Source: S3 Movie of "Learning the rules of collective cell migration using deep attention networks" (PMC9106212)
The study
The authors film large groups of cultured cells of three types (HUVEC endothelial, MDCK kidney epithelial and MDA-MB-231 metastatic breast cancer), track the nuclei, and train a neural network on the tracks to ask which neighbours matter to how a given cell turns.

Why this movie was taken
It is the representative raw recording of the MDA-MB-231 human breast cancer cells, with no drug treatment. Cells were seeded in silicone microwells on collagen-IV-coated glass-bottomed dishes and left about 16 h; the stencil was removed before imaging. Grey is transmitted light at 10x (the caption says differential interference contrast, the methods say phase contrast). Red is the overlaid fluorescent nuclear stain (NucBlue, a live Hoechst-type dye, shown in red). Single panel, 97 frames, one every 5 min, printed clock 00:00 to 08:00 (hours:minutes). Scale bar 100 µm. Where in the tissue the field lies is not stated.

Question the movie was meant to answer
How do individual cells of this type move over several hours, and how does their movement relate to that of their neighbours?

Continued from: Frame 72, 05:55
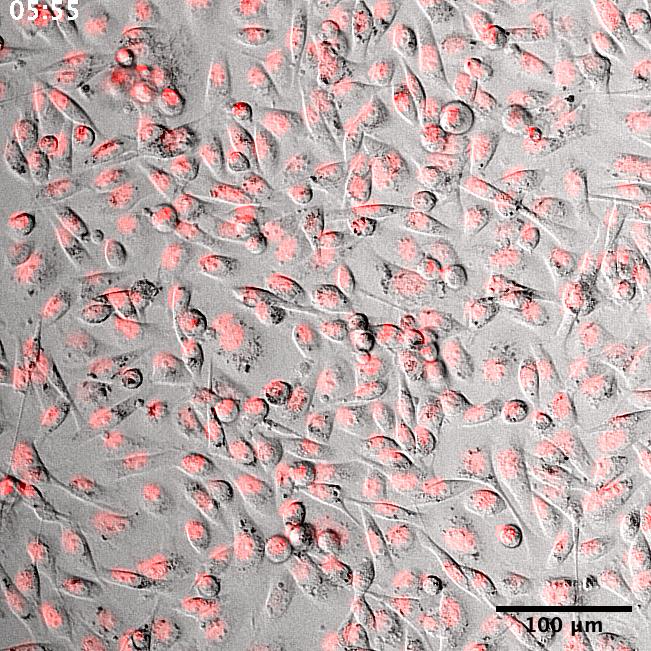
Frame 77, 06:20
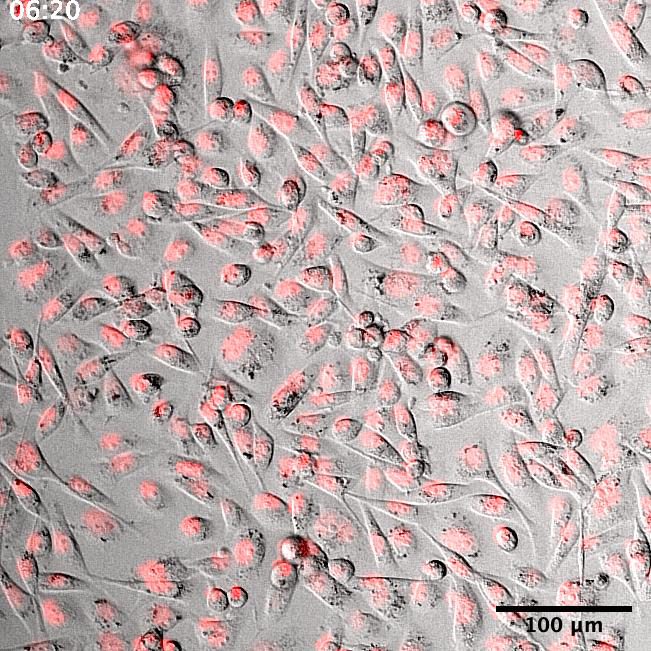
Overlap blurs the line between rounding and respreading among the MDA-MB-231 cells. Below the stationary granular cell left of centre, a dark, granular sphere meets a flatter neighbour, and by 06:05 a broad wedge covers both of their nuclei; by 06:20 the outline is an oblique spindle with the two nuclei close together. Either the round cell regained its grip on collagen beside its neighbour, or it slid onto that spread cell and was carried with it. No division is seen, so rounding here need not mean mitosis, and a tracker could easily merge the two.

Above it, a teardrop-shaped cell crawls about 25 µm in 25 minutes, trailing a tail that is gone by 06:15; its pace fits traction at the front with gradual rear release. The column beside the granular cell shortens instead: its lowest member moves about 20 µm toward the upper ones, mostly by 06:05.

Loose groups keep reshaping. The four resettled cells below the centre bunch again, one blurring above the others. A fine strand now runs about 55 µm from this clump to a round cell, possibly the kind of tether proposed earlier. At upper left, round cells string out across the broad, flat cell, which barely moves.

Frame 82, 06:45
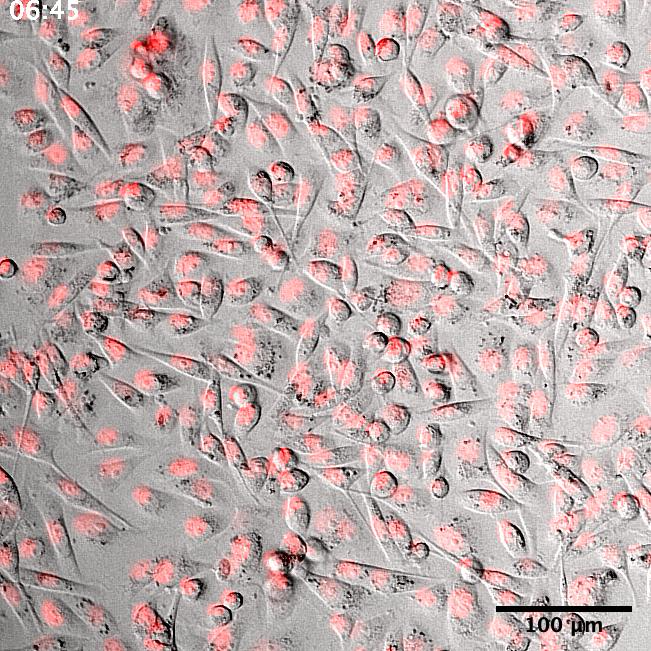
The MDA-MB-231 cells form another brief collision, this time between a tailed cell and a rounder one. Above the stationary granular cell, an oval cell holding a long downward process approaches a neighbour over 10 minutes. They overlap at 06:35, then by 06:40 lie side by side as a round cell and a teardrop with a roughly 50 µm tail. The tail, lost from neither view of the encounter, seems to end on the opposite side, so the two probably passed each other; overlap leaves identity uncertain, and nuclear tracks could swap here.

Beside the granular cell, round cells converge into two closely apposed bodies, a daughter-like pair made without evident division.

At upper left, the string draws into a compact, blurred clump above the broad, flat cell, which stays put. Right of centre, the curved chain loosens into smaller groups, and a round cell farther down lengthens, probably regaining grip on collagen. Spindles now lie along the strand I proposed as a tether, so it may instead have been a spindle's process.

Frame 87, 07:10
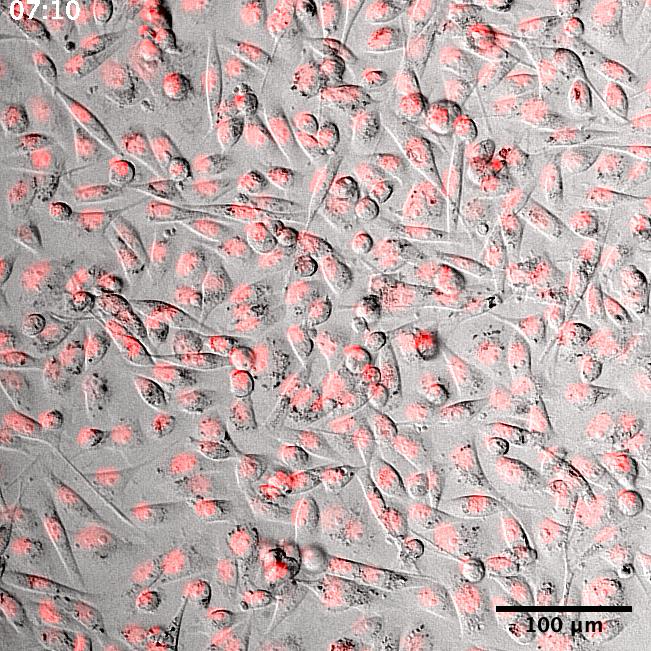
Left of centre, some MDA-MB-231 cells briefly share an orientation without travelling together. By 06:55 several spindles fan out from a dark, round cell, lying nearly side by side, and they stay so through 07:10 while their nuclei barely advance. Contact along their flanks, or tension on a shared attachment point, probably aligns them.

The collided cells above flatten close to where they met, the rounder one by 07:00 and the teardrop by about 07:05, when its tail is no longer distinct. That contact was brief and did not send them far apart.

Rounded cells still rearrange fastest. Those beside the broad granular cell near the centre line up as a column by 07:00, then bend and loosen. At upper right a blurred clump shifts about 25 µm by 07:00, then opens into separate cells, consistent with lift-off and resettling. The clump over the upper-left flat cell strings out and leaves one round cell apart, again showing reversible adhesion.

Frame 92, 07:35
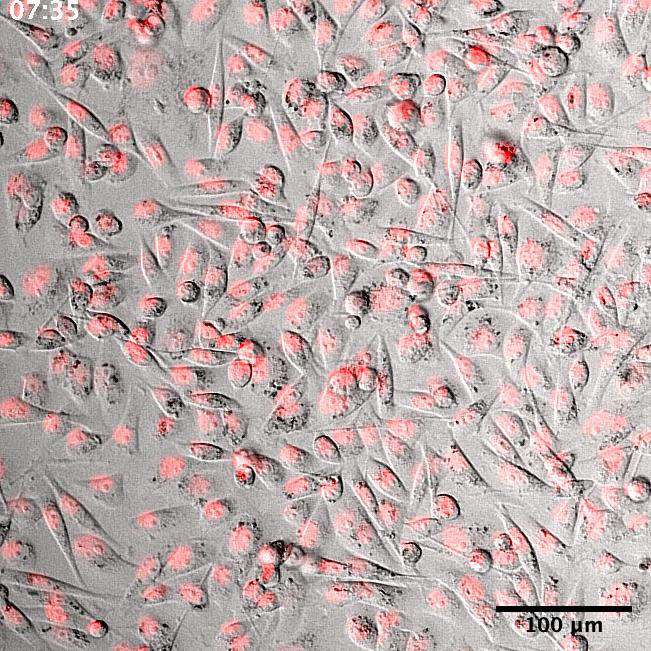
Shared orientation among MDA-MB-231 cells proves as short-lived as their contacts. Left of centre, the fan of spindles lasts to about 07:15, then several shorten into rounder bodies by 07:20–07:25, and only some are elongated again by 07:35. Loss of collagen grip under myosin tension probably broke the alignment; the spindles never advanced as a file.

Above the centre, two neighbouring oval cells meet by 07:15, and by 07:30 they appear as one enlarged, rounded body. Overlap is likelier than fusion, but a tracker could lose a nucleus here. Just to their right, round cells form a row, and two become a tight, daughter-like pair by 07:30 that is already changing shape by 07:35.

Higher up, a large round cell shifts about 25 µm, mostly in the first 10 minutes, then slows against neighbours, suggesting weak attachment followed by contact. Near the broad granular cell at the centre, the lower part of the column bunches over spread cells by 07:20, while its upper members stay beside the granular cell.

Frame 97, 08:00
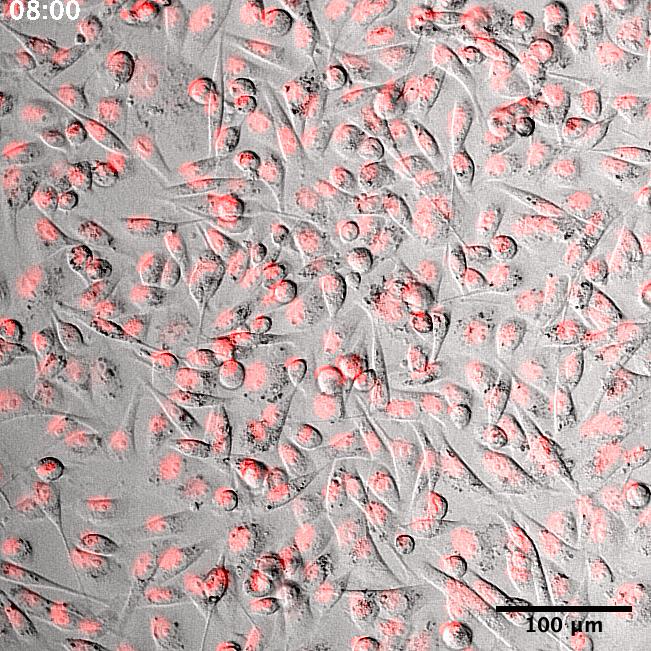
The MDA-MB-231 cells end the recording still moving separately, with tension release producing some of the sharpest changes. To the right of the centre, two spindles lying side by side, at least 80 µm long, are gone by 07:40 and compact bodies occupy their place, so their adhesions to collagen probably failed within five minutes. Left of centre, a large round cell beside the granular cell stays round throughout, shifting by about its own width without dividing, while the spindles near it still do not advance as a file.

At upper right, a blurred clump shifts roughly 30 µm, nearly all after 07:45, then opens into separate cells by 08:00, as if resettling. By contrast, round cells bunched near the centre stay pressed together throughout, so some loose contacts last at least 25 minutes. The upper-left flat cell barely moves.

Across eight hours I saw no lasting common direction: average nuclear drift never exceeds about 2.5 µm per hour in any hour, while single nuclei typically shift 2 µm or more every five minutes. Neighbours appear to act mainly through brief contact and tethering, and rounded, weakly attached cells probably add jumps unrelated to steering.

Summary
MDA-MB-231 cells crawl mainly as individuals: a front grips collagen IV and the rear follows, probably when myosin tension breaks its adhesions. From other work, little E-cadherin limits sheet-like pulling. From 00:00 to 08:00 the population stays discontinuous, and spindles, ovals and rounded cells intermix without a lasting shared direction. Some spindles advance steadily (about 30 µm by 04:05), while others recoil within five minutes (01:20–01:25, 02:00–02:05, 07:35–07:40). Rounded, loosely attached cells collide, bunch and separate (02:55–03:10, 04:30–04:50). Some clumps blur, probably lifting off, and shift about 35 µm in five minutes (04:05). Division is likely in one sphere that gives two adjoining bodies (05:20–05:55); another (02:25–03:20) rounds and flattens again without dividing, so roundness alone does not mean mitosis.

Over longer spans the broad cells do move. The granular cell left of centre, called stationary in single intervals, crept about 45 µm by 05:55, then turned and glided about 40 µm more by 08:00. The second broad, flat upper cell is the granular cell later seen near the centre; it moved about 115 µm by 04:30, mostly in one direction. Broad cells can therefore be slow but persistent.

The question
The movie answers this partly. It shows individual, uneven movement: gradual crawling (03:40–04:05), sudden recoil (01:20–01:25, 07:35–07:40) and jumps of rounded clumps (04:00–04:05, 05:40–05:45). Neighbours meet and part within minutes (02:55–03:10), and aligned spindles do not advance as a file (06:55–07:25). Patches of nuclei 15–30 µm apart share little motion (velocity correlation about 0.1), and essentially none beyond about 50 µm; the same measure on the study's MDCK movie gives about 0.6 at the same separation in pixels and stays positive several times farther. Coupling here therefore looks local, weak and brief, although one bunch stayed together for 25 minutes at the end. The movie cannot show how strongly a neighbour changes a cell's turns, or which neighbour matters; that needs tracks from many cells. Overlap, clumping and recoil could also corrupt nuclear tracks.

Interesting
1. Rounded clumps lift, shift and resettle (04:00–04:30, 05:35–05:55). Tethers or weak adhesion could carry cells passively, adding correlated motion without steering. I am fairly sure of the shifts, but not of the cause. Confocal z-stacks with a membrane label, tether ablation and floating beads to detect flow would separate tethers from drift.

2. Stretched spindles recoil abruptly (01:25, 02:05, 02:25, 07:40), and two of these recoils moved the nucleus about 19 µm within five minutes. Rear adhesion failure may set the rhythm of movement and some apparent turns. I am confident of the shortening, moderately so of the mechanism; in HeLa cells, partial loss of adhesion is enough to trigger actomyosin-driven rounding outside mitosis (PMC10165398). Paxillin and myosin reporters, with blebbistatin or varied collagen density, would test it.

3. Very broad cells with large nuclei glide slowly over long distances, at least in one case followed through almost every frame, while rounded cells gather over another. They could be polyploid cells whose wide adhesion favours persistence. Confidence in the movement is high, in polyploidy and its role low. Sparse labelling, quantified DNA content and speed compared with nuclear size would test this.

